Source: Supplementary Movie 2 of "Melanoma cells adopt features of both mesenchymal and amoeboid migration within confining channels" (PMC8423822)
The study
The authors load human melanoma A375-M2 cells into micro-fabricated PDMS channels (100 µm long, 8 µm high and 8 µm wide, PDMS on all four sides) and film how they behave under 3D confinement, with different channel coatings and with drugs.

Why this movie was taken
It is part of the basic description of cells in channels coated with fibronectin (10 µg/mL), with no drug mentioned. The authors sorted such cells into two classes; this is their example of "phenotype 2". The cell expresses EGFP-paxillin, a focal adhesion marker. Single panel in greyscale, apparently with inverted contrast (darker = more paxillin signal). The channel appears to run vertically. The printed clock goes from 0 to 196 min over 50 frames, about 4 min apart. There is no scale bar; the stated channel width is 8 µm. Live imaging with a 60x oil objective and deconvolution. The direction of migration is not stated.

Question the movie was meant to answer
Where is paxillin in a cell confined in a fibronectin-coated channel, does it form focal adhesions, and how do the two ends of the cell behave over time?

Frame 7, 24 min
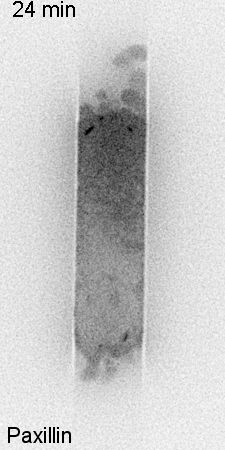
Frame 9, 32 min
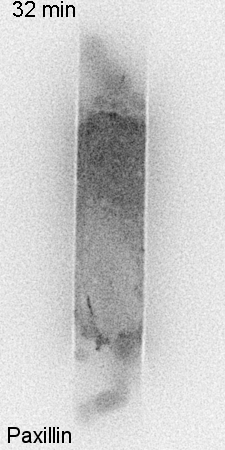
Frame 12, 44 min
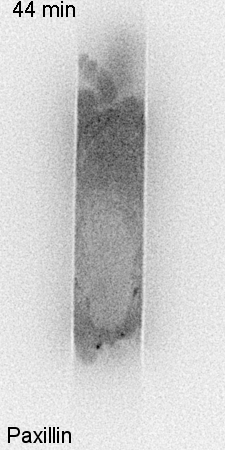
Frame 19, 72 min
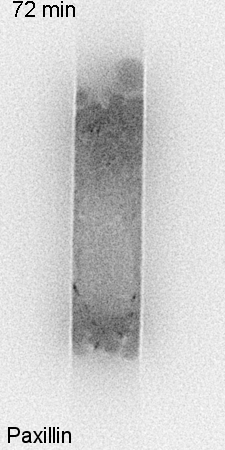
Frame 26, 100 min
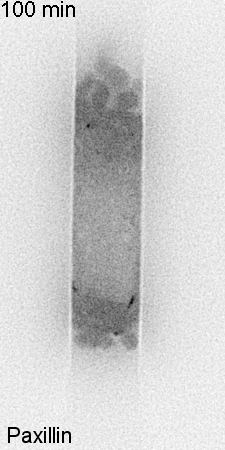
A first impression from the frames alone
Paxillin spots reappear at the same two sites for about two hours. Seen: a plaque near one wall is present at about 12-28 min and lost by 32. Spots then appear within roughly 1 µm of that site at 60-64, 84-104, 116 and briefly 144 min. A mirror site near the other wall is marked at 16-24, 64 and 88 min. Between episodes each site falls to background, while the lobes beyond change completely. The notes treat these as separate short-lived spots. Inference: the sites may keep a memory, through residual integrin clusters, a local fibronectin patch, a wall or corner feature, or a fixed end-point of an actin arc. Chance recurrence within a narrow adhesive band is the main alternative.

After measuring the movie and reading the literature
Adhesion spots return along one arch
In one blebbing melanoma cell squeezed in a channel, small adhesion spots at one end vanish and return, and 15 of 18 spot episodes lie on one curved line across the cell rather than at two exactly remembered points.

What the data cannot settle comes first. There is one cell, no actin, myosin or integrin channel, and no second paxillin movie of a cell blebbing at both ends. The cause of what follows is therefore untested.

The melanoma cell sits in a fibronectin-coated channel, blebs at both ends, and makes small paxillin plaques. The first reader saw plaques come and go at two mirror sites and suggested a memory of the sites. The coming and going is real. The left site is on at about 16-28, 40, 60-64, 84-104 and 116 min and falls to about a third of its on level or less between. The claimed return at 144 min is at another place. Plain cytoplasm gives no spots at the same threshold. In all 12 left-off frames up to 116 min a spot at the other cell end stays sharp, but only 4 of 12 have a sharp spot at the same end, so focus is unlikely rather than excluded.

The geometry differs from the claim. The sites are not two points: left episodes spread over about 1 µm. Counting each episode once, 15 of 18 lie within 0.5 µm of one shallow arch, also when each is left out of the fit; random positions give 6.5 on average and never more than 13. Three episodes lie off it. A third position near the apex appears early and persists from about 104 min as the strongest spot, while the side sites fade.

Returns are far closer than random positions in the band, mainly because spots are held to this line. Along the arch, clustering is modest overall (p=0.01 by mean, not by median) and not beyond chance in the left half (p=0.11-0.16). In the gaps, paxillin at the left site is no higher than elsewhere on the arch. Nothing here requires a memory, though an integrin scaffold without paxillin would be invisible.

All three right bouts (7 frames) fall within left bouts (p=0.02, the test's floor), but the continuous correlation is not significant (p=0.11). Shared control by tension is only a suggestion.

The paper's myosin image of another blebbing cell shows an arch of the same shape (Fig. 2B), and in Movie 1 spots lie at both ends of the slanted front. The best reading is plaque turnover on an actomyosin arc, an inference. Arc-end adhesions under tension are known in flat cells (PMC4714978). What remains new is their repeated loss and return behind blebs in a channel, which the paper's Fig. 2A shows only for the first episode. It is a modest case of known behaviour.

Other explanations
1. Site memory (residual integrin clusters or fibronectin patch). For: approximate returns; midline returns within about 0.4 µm. Against: left-half clustering along the arch not beyond chance (p 0.11-0.16); left positions wander about 1 µm; gap signal at the left site is no higher than elsewhere on the arch; midline spot slides from 4.55 to 3.88 µm. A paxillin-free integrin scaffold is invisible here. Probability 0.12; not excluded.

2. Wall or corner feature. For: mirror positions. Against: sites lie 1.1-1.9 µm inside the walls and move; the strongest site is near midline. Probability 0.04.

3. Focus changes hiding permanent plaques. For: left and right on together; weak negative left-rear correlation (-0.39), as tilt might give. Against: 12 of 12 off frames keep a sharp rear spot and 4 of 12 one at the same end; from frame 31 the midline spot is sharp while the left is gone. In 8 of 12 off frames there is no same-end bright spot, so single gaps are not fully cleared. Probability 0.1.

4. Noise or display scaling. Against: no false detections in plain cytoplasm at z≥6; bouts last up to 6 frames. Probability 0.02, though one-frame episodes are weaker.

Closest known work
PMC4714978 (nearest; opened by passages): in flat U2OS cells arcs pull on focal adhesions at their ends, which enlarge and align with the arc while central adhesions shrink. Same: plaques at arc ends, aligned along it. Differs: no channel, no blebs, no repeated loss and return; here the near-midline spot persists while the ends fade.

PMC8423822 (source, opened): same cell; adhesions in blebbing cells and myosin at bleb bases. Left as new: placement on one arch and repeated turnover.

PMC10920918 (opened by passages): focal adhesions can start from a stable αVβ5 scaffold of non-canonical adhesions; the known mechanism for site memory. No integrin imaged here.

PMC3206032 (opened by passages): adhesion proteins in travelling ventral actin waves; here the arch stays put.

PMC10435235 (abstract only): inactive integrin clusters precede focal adhesions. PMC5906457 (abstract only): Src, adhesions and blebbing.

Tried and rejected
Tests that could not be run: actin, myosin, integrin or fibronectin imaging, a second cell in the same channel, and other phenotype 2 paxillin movies (none supplied). Vertical registration by wall texture failed. Automatic cell-margin estimate jumped with bleb shape, so '2-3 µm behind the margin' is unmeasured. The first false-positive count (13.75-15.5) included wall strips and the other cell end; restricted to plain cytoplasm it is 0 at z≥6. Rear wall-plaque tracking jumped and was dropped. My earlier 92% arch figure gave too much weight to one spot; replaced by 15 of 18 episodes. A hint of residual left signal in gaps did not survive comparison with the rest of the arch. Several tests, no multiplicity correction.

